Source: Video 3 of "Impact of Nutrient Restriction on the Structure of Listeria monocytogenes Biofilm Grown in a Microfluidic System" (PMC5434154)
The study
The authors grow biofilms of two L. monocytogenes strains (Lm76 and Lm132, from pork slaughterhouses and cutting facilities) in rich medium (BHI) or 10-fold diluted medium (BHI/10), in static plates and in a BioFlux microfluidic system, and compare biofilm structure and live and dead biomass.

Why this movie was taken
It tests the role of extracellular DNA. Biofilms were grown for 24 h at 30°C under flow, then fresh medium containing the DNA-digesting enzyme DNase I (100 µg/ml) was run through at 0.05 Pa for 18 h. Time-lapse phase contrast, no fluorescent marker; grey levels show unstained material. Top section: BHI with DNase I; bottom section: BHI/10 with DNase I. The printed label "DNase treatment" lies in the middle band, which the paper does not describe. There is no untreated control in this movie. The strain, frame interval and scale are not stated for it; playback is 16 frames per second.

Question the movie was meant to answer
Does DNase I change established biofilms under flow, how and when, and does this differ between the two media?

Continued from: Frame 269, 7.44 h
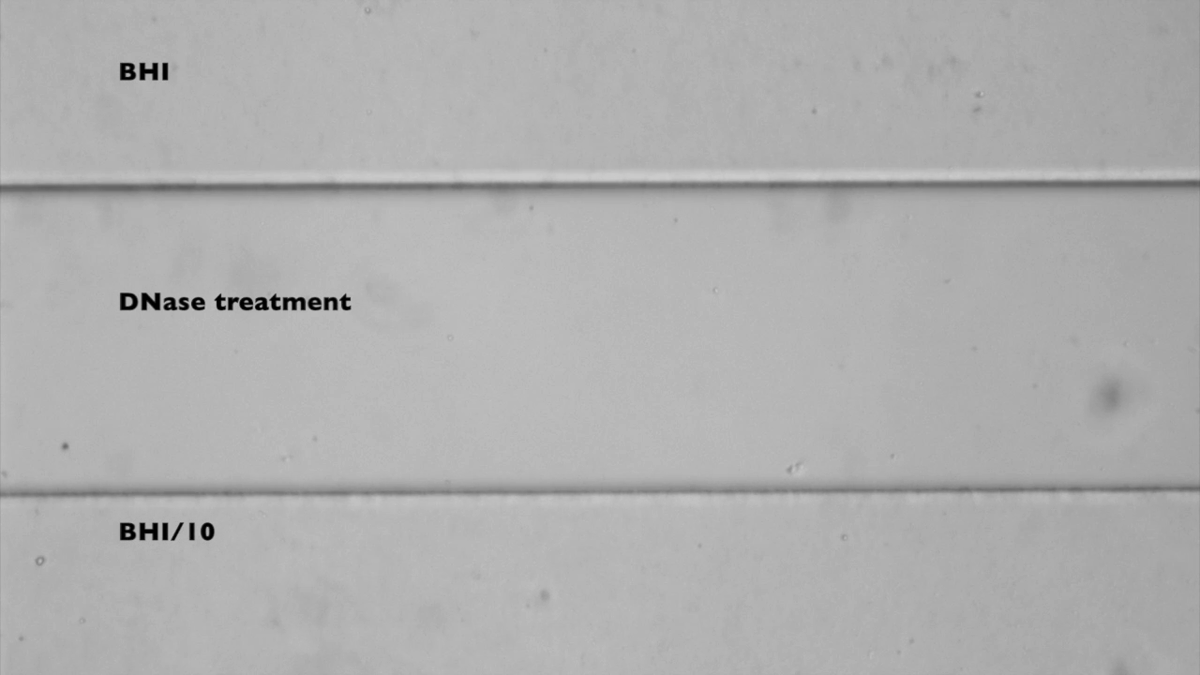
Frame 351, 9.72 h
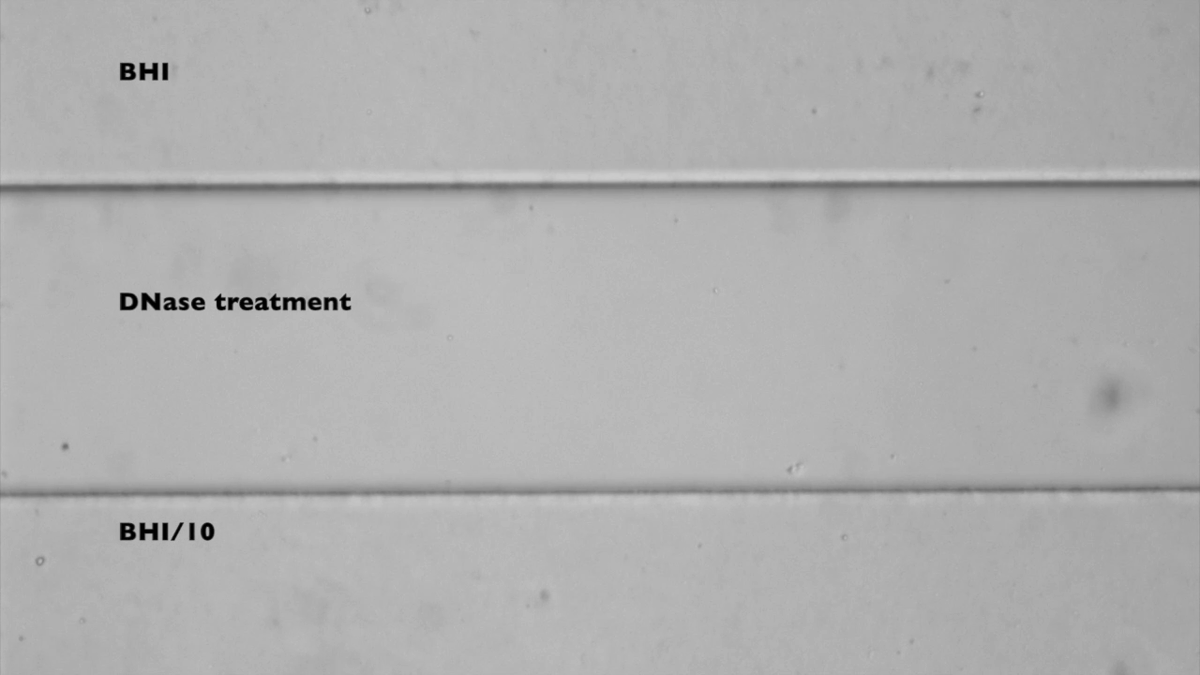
Both channels have nearly settled into a cleared state, with no visible rebuilding over a nominal 2.3 h. In BHI, a few small, faint groups remain along the line where the clumps came apart. One of them slides a short way downstream between about 8.7 and 9.4 h and lodges again, while the others barely move. The remnants do not clearly grow, so some biomass is still loosely held and catches on matrix residue or a surface irregularity.

In BHI/10 the surface stays bare. Its faint, unmoving smudges resemble the out-of-focus marks in the middle band and are probably not residual biofilm.

DNase does not kill bacteria, so survivors could divide in the fresh medium, and about two doublings would be expected in BHI at 30°C if the hours hold. The lack of accumulation suggests that daughters wash away, perhaps because newly released DNA is cut before it can anchor them. However, too few surviving cells, slow growth or shear alone would look the same in BHI without an untreated channel.

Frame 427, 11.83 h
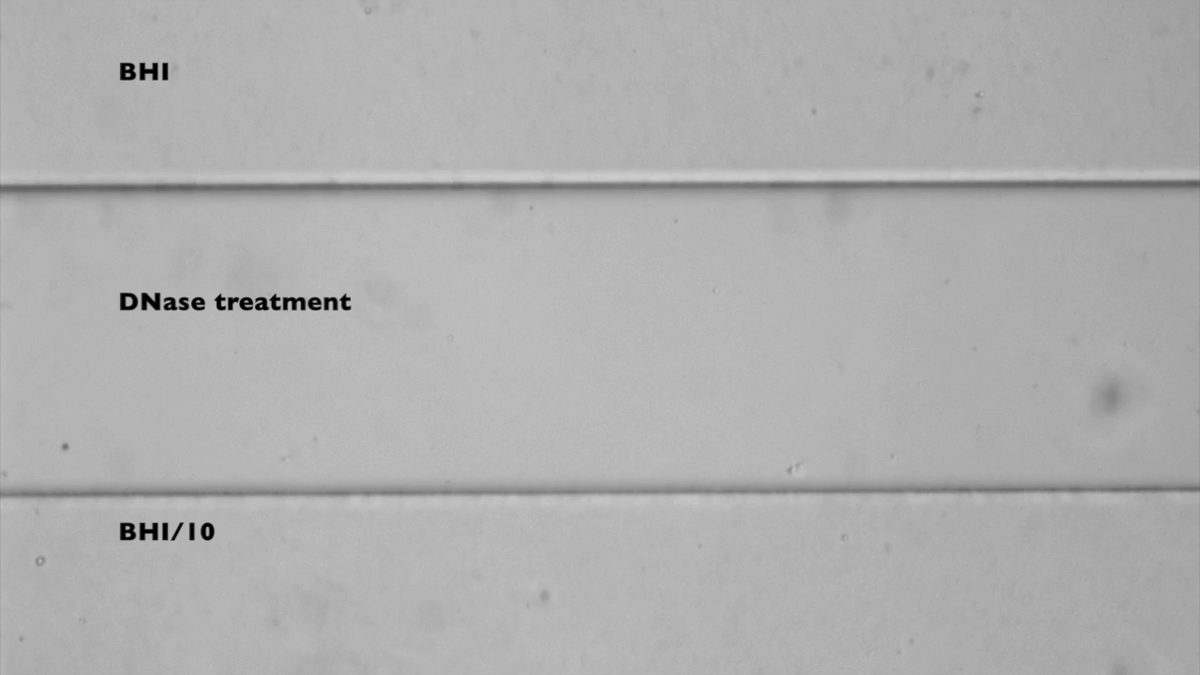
The cleared state holds in both media, with no cluster re-forming over another nominal 2.1 h. In BHI, most of the faint groups where the clumps came apart keep the same spacing and size, but one of the faintest, at the upstream end, fades away between about 10.8 and 11.4 h. Some of what remains is therefore still being lost, while the rest may be firmly held cells, matrix residue DNase cannot digest, or marks on the surface. Without growth, unstained contrast cannot tell these apart.

In BHI/10, the surface has now stayed bare for over six nominal hours since its last faint bands cleared. Surviving cells dividing while attached should have made visible microcolonies by then, even in diluted medium, if the hours are right. Few cells probably remain on the surface, and any daughters or arriving cells fail to stay. Continued DNA cutting could explain that, but so could shear alone, and neither shows whether the departed bacteria are alive.

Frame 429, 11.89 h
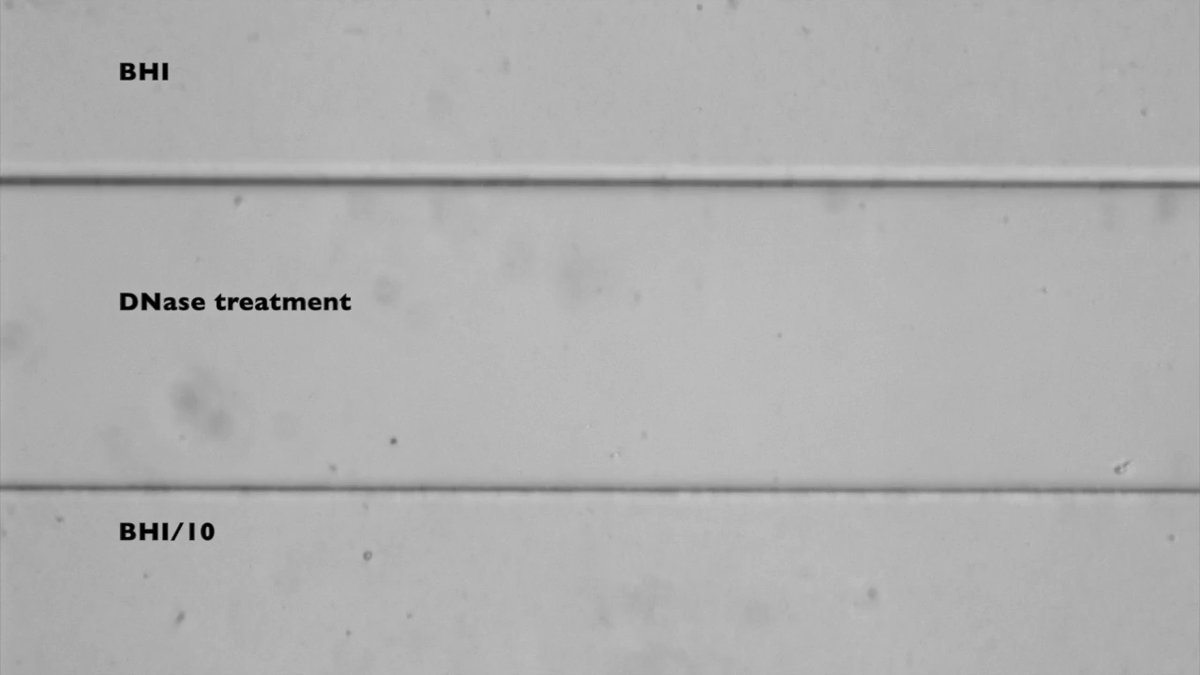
Neither population visibly changes at this step: the view of the plate jumps along the channels and tilts slightly, carrying the walls, middle-band specks and surviving BHI/10 marks together. Most of the faint BHI groups have gone out of view, so their absence is not a late detachment, although a faint group that lay upstream of them is still visible near the downstream edge.

The jump exposes stretches farther upstream. In BHI/10 the new stretch is almost bare, with only isolated specks that could be a few cells or debris, so its biomass loss probably reached beyond the area followed so far. In BHI the new stretch is not quite clear: several small, faint clumps remain, mostly toward mid-channel. Some BHI biofilm has therefore outlasted nearly seven nominal hours of labelled treatment, as expected if its matrix depends less on DNA or if enzyme and shear act unevenly. How much biofilm these stretches held before treatment is unknown.

BHI/10's faint smudges move with the walls, so they belong to the plate, but whether they are residue or dirt remains open. The jump itself says nothing about how firmly any remnant is held.

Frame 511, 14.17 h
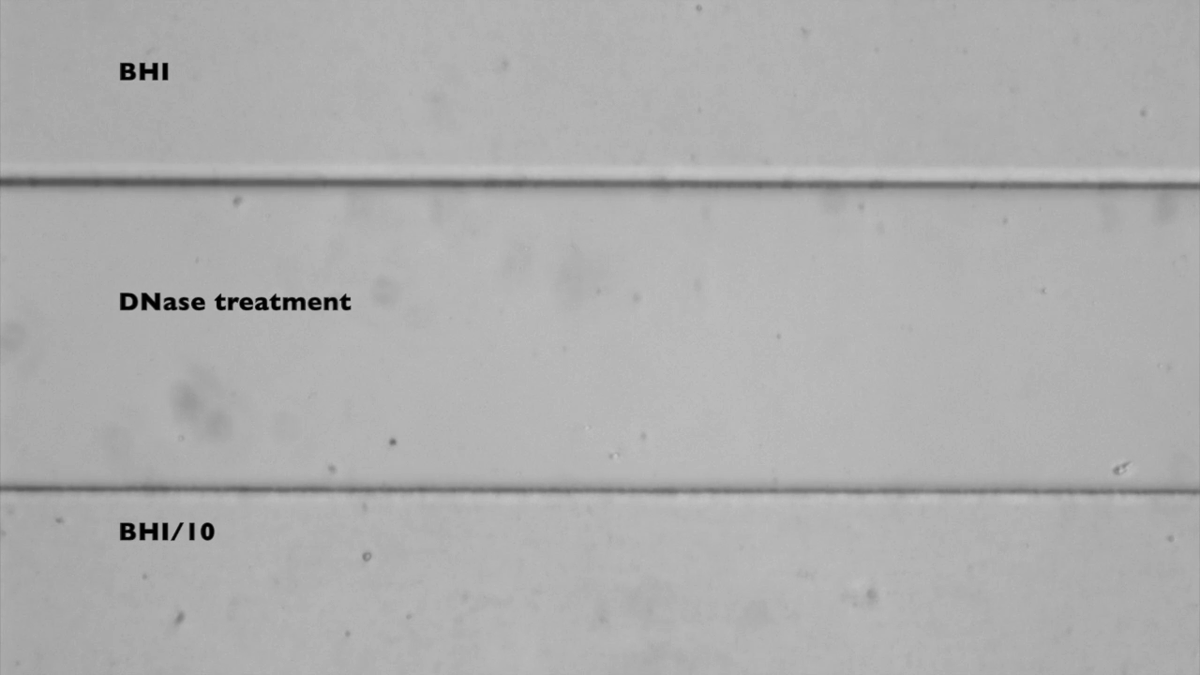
The BHI channel sheds its last clumps over this nominal 2.3 h. A group toward mid-channel creeps downstream and is gone by 12.7 h. Another clump slides slowly, stretches into fragments by about 13.2 h and has almost vanished by 13.7 h. A third, near the downstream edge, gathers and moves out of view by about 12.9 h. The walls and the sharp isolated specks stay fixed, so biomass is being carried off. The sequence of creep, stretching and release is the one seen earlier in both media, which means that BHI clearance continued for about eight nominal hours after the DNase label appeared.

The isolated specks that neither move nor enlarge are probably debris, since attached, dividing Listeria should have doubled about twice in BHI if the hours hold. In BHI/10 no clusters return; a faint grain in broken rows along the channel becomes slightly more visible, which could be a few attached cells or better focus, since specks in the middle band sharpen too.

Slow, piecemeal loss fits a matrix that weakens gradually, through DNase or otherwise, under steady shear. Without an untreated BHI channel, the two cannot be separated here.

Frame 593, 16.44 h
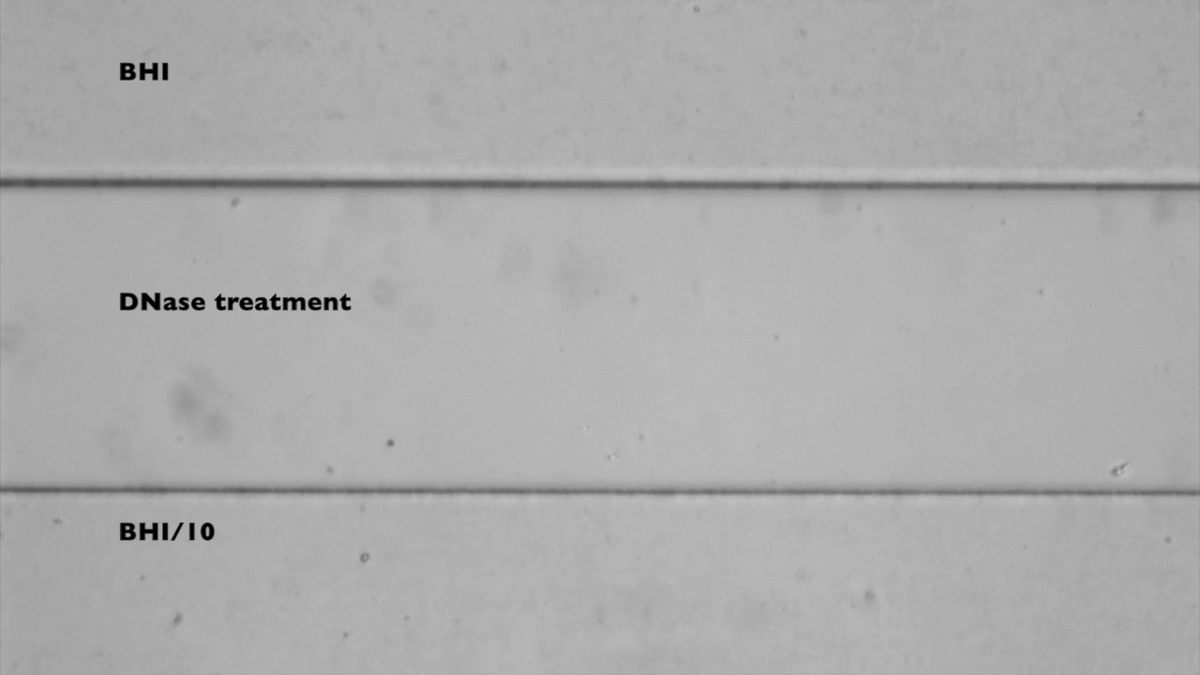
The BHI channel is no longer quite empty: many small, faint patches emerge across it from about 14.9 to 15.3 h and increase roughly threefold in number by 16.4 h. The middle band stays smooth, with no more marks than before, so this is material in the channel and not blur. The patches hold their places as they darken and form no large clusters like those seen earlier, while the isolated specks neither grow nor leave, which still favours debris. One compact aggregate flashes past at about 16.3 h, so detached material is still arriving from upstream.

The likeliest source is surviving or arriving Listeria multiplying in rich medium as a thin, attached layer. DNase does not kill cells, so sparse regrowth without clusters would fit continued loss of DNA-based cohesion. Protein deposit or precipitate could look similar, and single cells are not resolved.

BHI/10 shows only a faint grain in broken rows along the channel, already present by about 14.6 h and not thickening after that. This would fit slower growth on sparse nutrients, but it is too weak to call. Neither channel visibly rebuilds its former biofilm.

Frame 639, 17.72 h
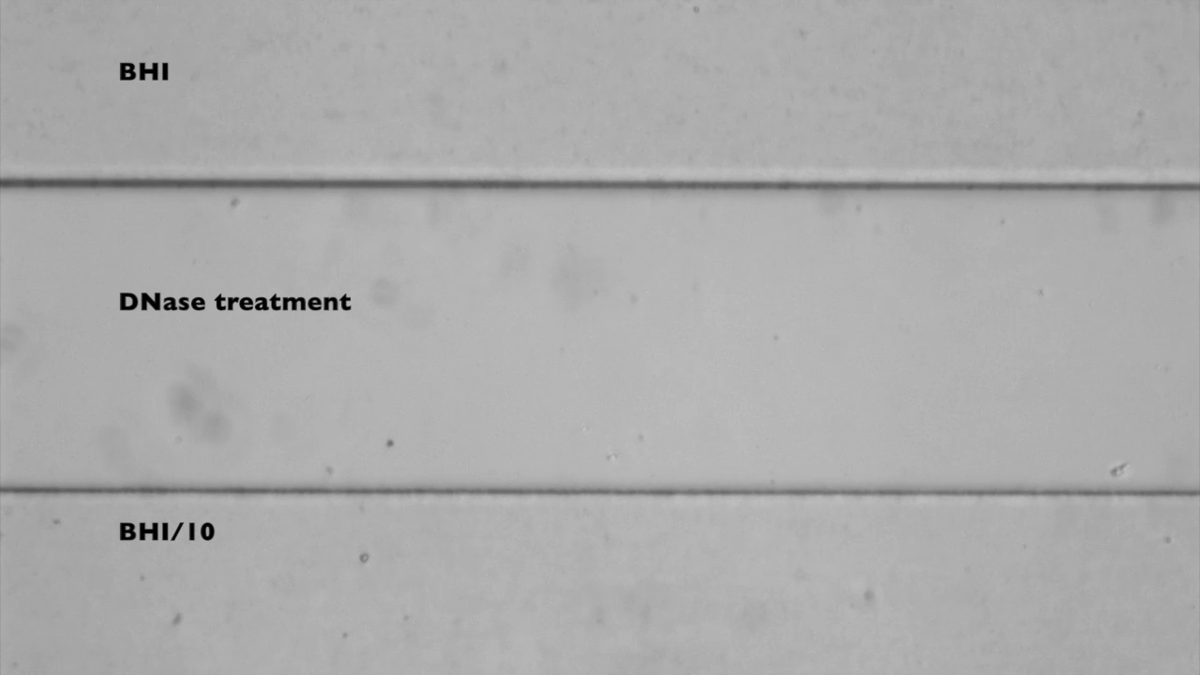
The BHI channel keeps its fine mottling without clear further thickening, and neither medium rebuilds compact clusters over this nominal 1.3 h. The small BHI patches hold the same positions and stay about as numerous, which again favours a thin attached layer or deposit. If it is surviving Listeria, they are growing slowly or losing daughters as fast as they divide. Precipitate remains possible.

In BHI/10 the surface stays almost bare. One tiny speck beside the wall seems to have gone, too little to call detachment, and the other isolated specks persist unchanged, which again suggests debris.

Both established biofilms were therefore lost around the labelled enzyme treatment, BHI/10 first, and did not visibly recover. This fits extracellular DNA giving cohesion in BHI/10, where a companion movie shows an untreated channel keeping its clusters. In BHI the loss was slower and no untreated channel is available, so flow alone is not excluded there. The label covers under 13 nominal hours against the 18 h described, so my growth-rate arguments remain loose.

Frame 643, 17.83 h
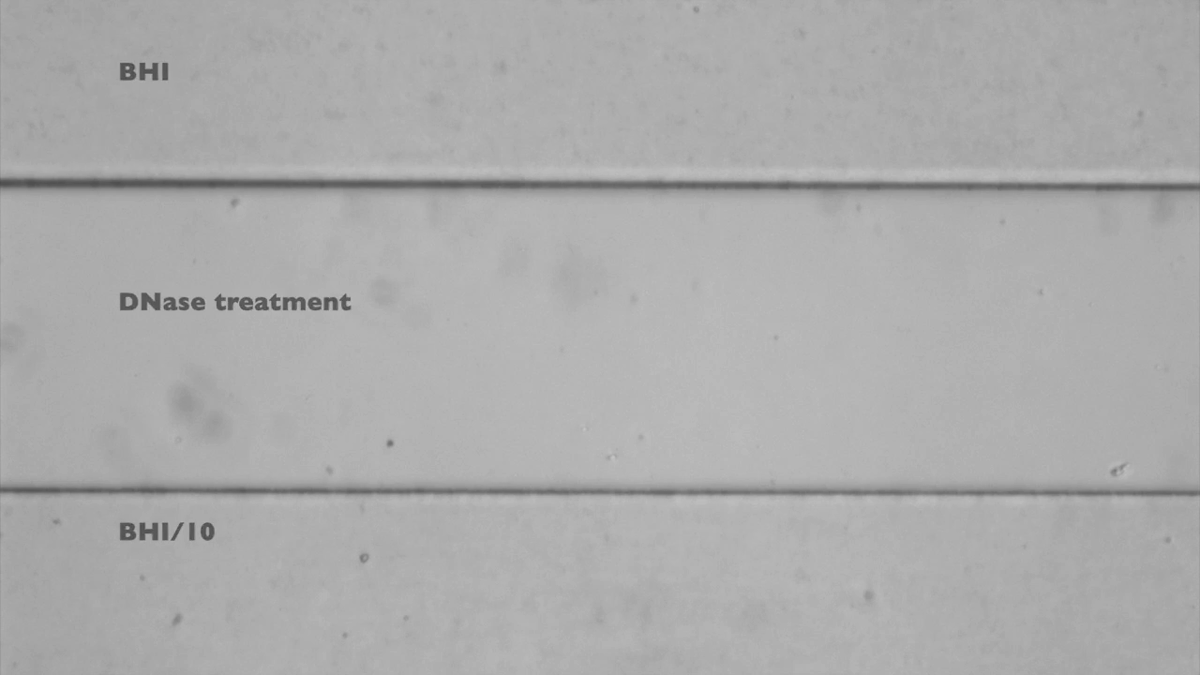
Neither channel visibly changes over these few nominal minutes. In BHI the fine mottling keeps its grain and its coarser patches stay in place, and in BHI/10 the isolated specks neither move, grow nor leave. The interval is too short for Listeria to divide appreciably, so it cannot tell a thin layer of surviving cells from precipitate. All the captions are fading together, which is probably the end of the edited movie and does not show that the enzyme was withdrawn, so recovery without DNase goes untested.

The system therefore ends with its compact clusters gone in both media and none rebuilt. Loss of cohesion through cutting of extracellular DNA remains the likeliest cause, with shear removing the loosened cells. The earlier loss in BHI/10 may reflect a different matrix, but the few BHI clumps in view and the lack of an untreated channel under the same flow leave that comparison weak.

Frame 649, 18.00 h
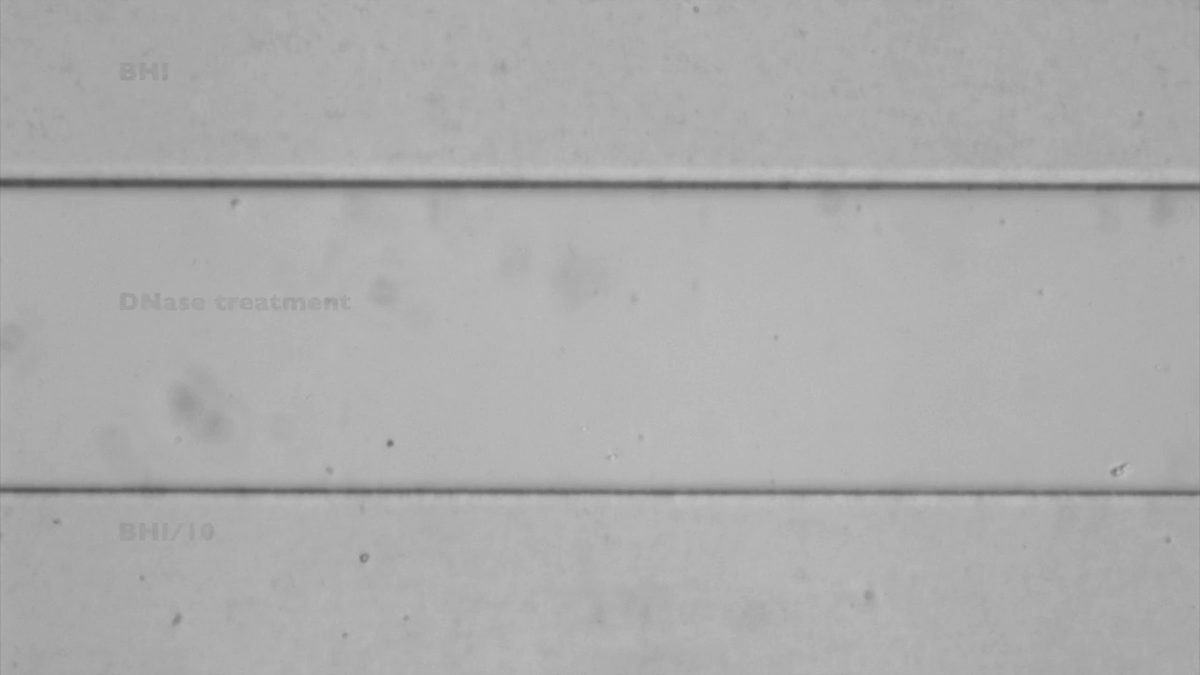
Neither population changes in these last nominal ten minutes. In BHI the fine mottling and its coarser patches stay in place, and in BHI/10 the isolated specks neither grow, divide nor leave, while the captions fade out. Material that holds position under flow still fits a thin attached layer or deposit better than suspended cells, but whether it is living Listeria remains open.

The nominal clock ends at 18 h, matching the described treatment length, yet it includes the stretch labelled "Without DNase". If the labelled treatment alone lasted 18 h, its real intervals were probably about 1.4 times longer than I quoted, so BHI/10 collapsed a little more slowly and both channels went longer without rebuilding clusters. The order of loss is unaffected. It also strengthens the inference that few cells divided and stayed attached, though whether cut DNA or shear alone kept them off remains unresolved.

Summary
Listeria biofilm persists under flow only while matrix cohesion and surface attachment withstand shear; extracellular DNA is one possible load-bearing component. Times are nominal. At the start, BHI/10 held many scattered clusters, with fainter rows along the channel between them, while the visible strip of BHI held only a few clumps. Both stayed unchanged under "Without DNase" until about 3.9 h. Biomass in both channels then stepped downstream, probably as flow restarted or the medium was exchanged, and the BHI clumps kept creeping. From 4.7 h the BHI/10 clusters crept faster and faster, and by 5.17 h, with "DNase treatment" displayed, they had almost cleared, mid-channel before the wall. BHI gave way more slowly: the main clump by 6.0 h, the next by 7.4 h, and clumps farther upstream by about 13.7 h. DNA cutting probably loosened the BHI/10 clusters and shear removed them. Neither medium rebuilt clusters by 18 h, although many small fixed patches, perhaps surviving cells, appeared in BHI from about 15 h.

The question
Partly answered. Established biofilm disappeared from both media around the labelled treatment: compare 1.56 h (clusters present) with 7.44 h (BHI/10 bare, faint remnants in BHI). BHI/10 collapsed between 4.72 and 5.17 h; BHI lost its clumps one by one from 5.4 h. Frames at 14.17 and 18.00 h, from a shifted view, show no rebuilt clusters. For BHI/10, DNase is the likeliest cause: in a companion movie of this study an untreated channel kept its clusters while its treated neighbour lost them, and another strain behaved the same way (PMC4686886). For BHI the cause is open, because there is no untreated channel and that other strain's BHI biofilms resisted DNase. The moment of enzyme arrival is uncertain, since movement began before the label changed. The difference between media is weak because few BHI clumps were in view. Unstained contrast cannot show whether departed cells were alive.

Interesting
1. Clusters stepped downstream together at about 3.94 h, held or crept, then accelerated and detached, those near the wall last. This looks like a biofilm bending under load and then losing cohesion. The pattern is clear; DNA digestion as the cause of the later acceleration is moderately likely. Test: step the flow with active DNase, heat-inactivated DNase or buffer, tracking clusters across the channel.

2. Small fixed patches multiplied about threefold in BHI from about 15 h, with only faint grain in BHI/10. Surviving or arriving Listeria may regrow as a thin layer that cannot form clusters without intact DNA; precipitate is possible. Confidence is low. Test: live/dead staining, higher magnification, a cell-free channel with DNase, and enzyme washout to see whether clusters return.

3. Before treatment, diluted medium carried far more visible clusters than BHI, with rows aligned along the channel. A companion growth movie shows the same contrast. Scarce nutrients or low ionic strength may favour attachment or DNA release, and flow may align growing chains. Confidence in the cause is low. Test: replicate channels with matched seeding, extracellular DNA staining and varied shear.

